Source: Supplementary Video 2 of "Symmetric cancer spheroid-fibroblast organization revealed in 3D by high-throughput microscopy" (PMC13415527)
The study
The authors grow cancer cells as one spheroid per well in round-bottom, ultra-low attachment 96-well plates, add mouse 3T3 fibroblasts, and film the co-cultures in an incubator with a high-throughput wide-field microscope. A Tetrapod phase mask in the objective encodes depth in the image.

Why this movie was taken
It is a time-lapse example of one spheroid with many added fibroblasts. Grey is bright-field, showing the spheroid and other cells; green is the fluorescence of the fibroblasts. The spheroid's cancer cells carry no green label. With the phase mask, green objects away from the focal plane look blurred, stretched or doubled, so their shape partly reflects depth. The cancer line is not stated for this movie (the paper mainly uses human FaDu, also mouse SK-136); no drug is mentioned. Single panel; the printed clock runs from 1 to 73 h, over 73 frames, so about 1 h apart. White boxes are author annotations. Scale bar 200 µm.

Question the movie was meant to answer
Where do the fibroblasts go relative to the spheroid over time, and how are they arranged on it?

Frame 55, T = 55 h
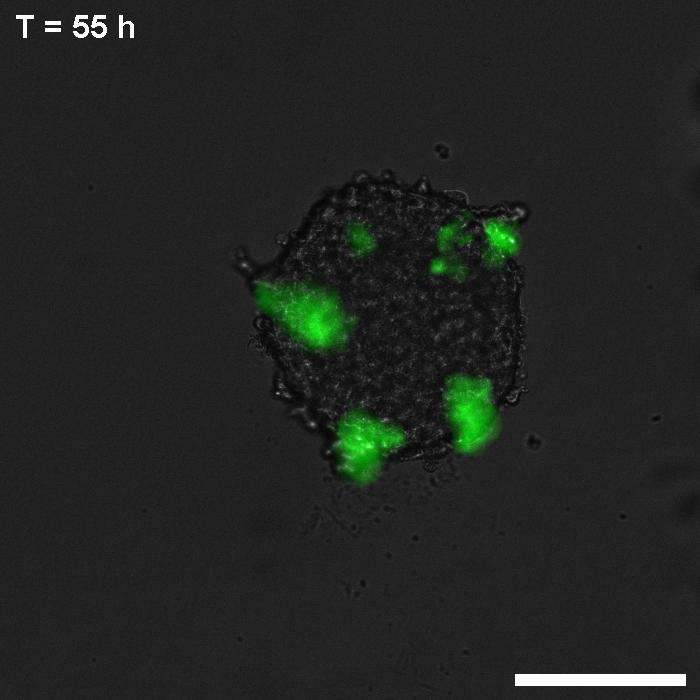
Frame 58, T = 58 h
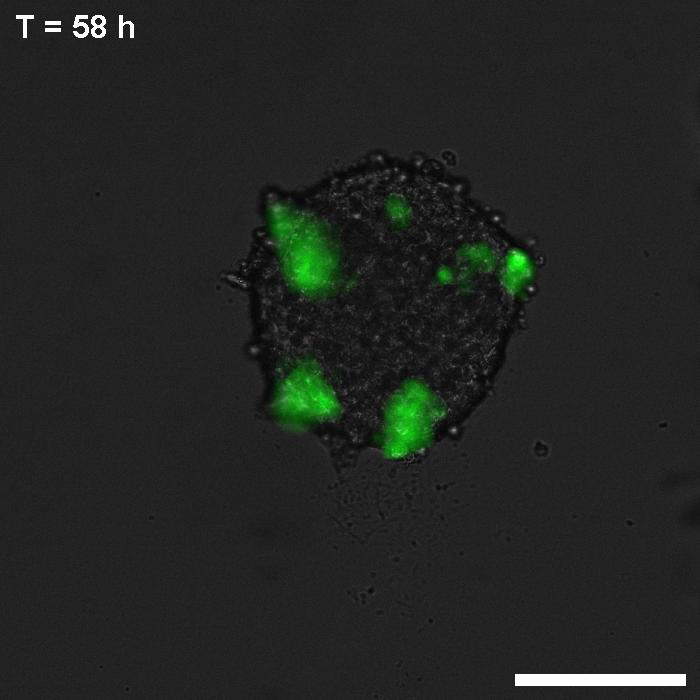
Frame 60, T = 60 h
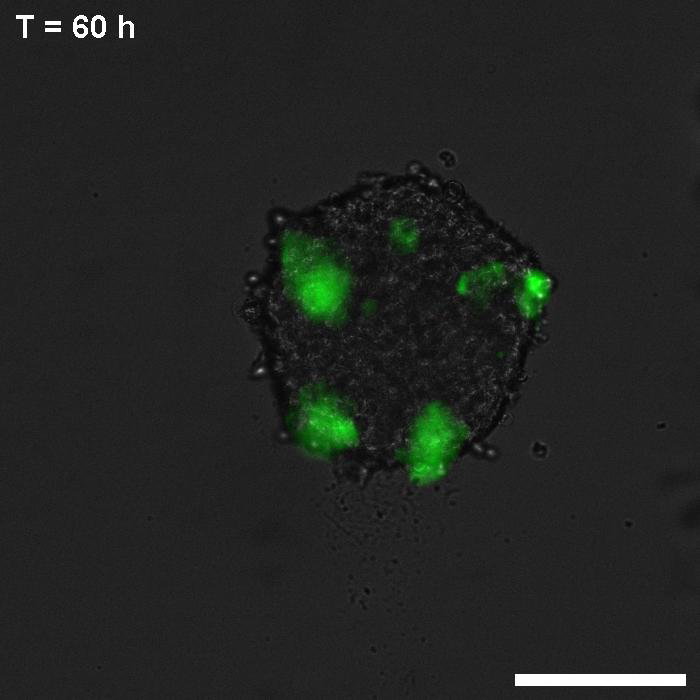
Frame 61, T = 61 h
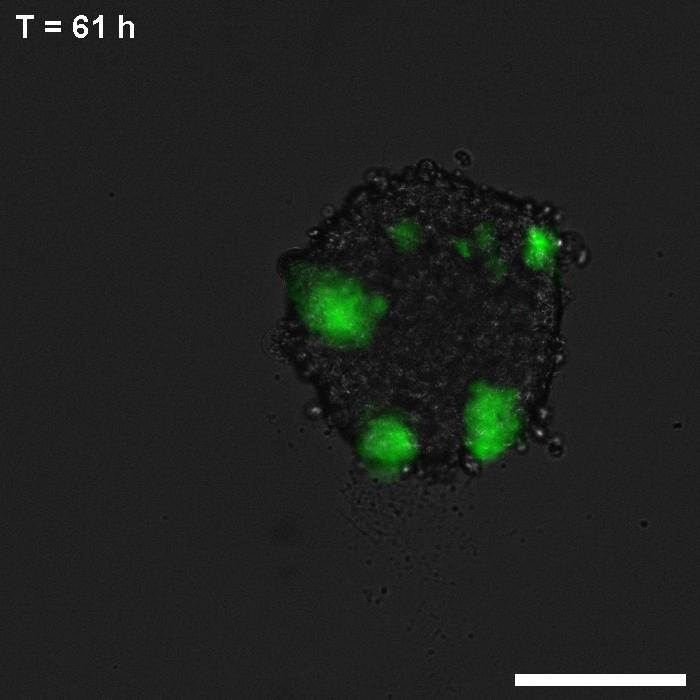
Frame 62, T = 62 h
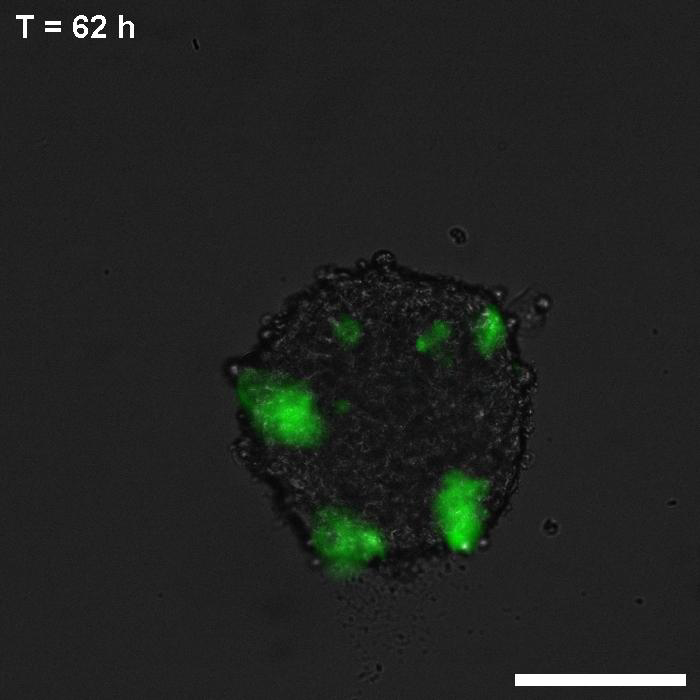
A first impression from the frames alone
Cancer tissue may overgrow the largest fibroblast patch, a passive route to burial without invasion. Seen: the large knob sits at or beyond a corner until about 63 h. By 66-73 h a clear margin of unlabelled tissue lies outside it, while the spheroid widens and the knob's texture becomes smoother and more blurred. Inference: the rim may advance past the fibroblasts, so an apparently internal position need not mean fibroblast invasion. Patch contraction, inward crawling, or a knob that simply lies above or below a wider equator are alternatives.

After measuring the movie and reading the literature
Growing tumour edge outpaces its largest fibroblast patch
As this cancer-cell ball widens late in the film, its edge moves outward past the largest fibroblast patch, which keeps nearly the same distance from the centre, so a patch can come to look internal without moving inward, although a single view cannot show that it is truly covered.

Three tests that would settle this could not be run: the depth of the patch, labels on the cancer cells beside it, and a spheroid that cannot grow. What follows is about positions in one projection.

Fibroblasts added to a tumour spheroid gather in patches on its surface. By the end of this film the largest lies inside the outline. Did it move in, or did the cancer tissue grow out past it?

The observation holds. At 55-58 h the patch reaches to about 5 µm from the edge; at 70-73 h it stops about 42 µm short. The edge moved outward by about 33 µm along that direction, while the patch's outer limit began and ended near 164 µm from the centre. Its centre drifted outward by only 0.33 ± 0.22 µm per hour while the radius grew by 2.13. The gap also grows at half-maximum brightness, although a dim outer tail fades at 64-66 h.

The behaviour is not general. Of five patches, two are left behind (the large one and a small one that always sat well inside the outline), one lags slightly, and two ride out with the edge. In Video 1, of five single fibroblasts followed, two keep their distance from the centre as the edge recedes from them, one moves inward and two move outward. So growth past fibroblasts, inward movement and outward carriage all occur.

Other measurements also count against a purely passive story. Between 42 and 54 h the large patch shifted inward by 10-20 µm while the spheroid grew little. In the later window it fell behind even swelling, which growth concentrated near the surface and slow crawling would both produce. Its smoother look is shared by the whole thickening spheroid. It could also lie on the lower face; a round, apparently in-focus green object beside it, close to the spheroid's middle, argues mildly against this, but the late focal height is unknown.

The source paper calls the behaviour penetration towards the core and, in the text, six figures and supplement passages examined, does not raise tumour growth as a cause. Passive internalisation of surface beads and tumour cells in spheroids is long known, and fibroblasts often end in spheroid cores. What remains is one measured instance with a fibroblast patch, and its contrast with neighbours: a new case of a known kind. Labelled cancer cells and optical sections at 42-73 h, with a growth-arrested control, would decide it.

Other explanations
1. A lies on the lower or upper face inside a wider equator, so is not buried: about 0.3. For: clusters gather in the lower half early (Supplementary Note 12); single view; the two clusters left behind are the two at about 0.6 of the radius, as face-lying clusters would be. Against: near-focus satellite object; untreated clusters have median depth near zero at 35 h in the paper's set (Fig. 6c); evenly expanding surface would keep relative radius constant, and it falls.
2. Inward crawling or contraction as the main late cause: about 0.2. For: inward shift at 42-54 h; falling relative radius; one Video 1 cell moves inward. Against: no net inward motion at 55-73 h.
3. Fading or scatter of the outer tail: contributes. For: area drop at 66 h; B dims from 332 to 98 flux units. Against: half-maximum gap also grows; A's total signal 400 to 361.
4. Rolling of the spheroid: unlikely. C and D keep their relative radius and A-B is constant, though B drifts slightly.
5. Outline or focus artefact: the rim darkens; probably several µm at most (inference), against 33 µm.

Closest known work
Nearest opened: PMC7455028, which models Dorie et al. 1982/1986 (not opened): inert microbeads and labelled tumour cells placed on a spheroid are carried inside by proliferation and cell flow. Same: surface objects become internal without their own motility. Differs: beads and tumour cells with core-directed flow; here a fibroblast patch at nearly constant radius. What is left as new is only this instance with a living fibroblast patch, and its difference from neighbouring patches.
PMC13684131 (opened): fibroblasts added to preformed spheroids often end in the core or mixed, attributed to surface tension, EMT state and assembly order. Same end state; no growth-versus-invasion test in the passages read.
PMC6832590 (opened): FaDu/fibroblast spheroids, fibroblasts clustered mostly in the centre at high ratio; co-seeded.
PMC12731055, PMC10869726 (abstracts only): fibroblast core with cancer outside; segregation, and wrapping under confinement.

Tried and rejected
Even swelling alone: predicts an edge gap of about 6 µm, measured 42 (inference), and constant relative radius, which falls for A. Threshold-only explanation: half-maximum gap grows too. Whole-outline centre: biased by debris, repeated without that sector. Depth of A from its elongation: rejected, because its long axis turns with the spheroid. Blur as a sign of burial: not specific. A claim that late penetration in general is overgrowth: dropped, because counts are 2 of 5 clusters and 2 of 5 single cells.

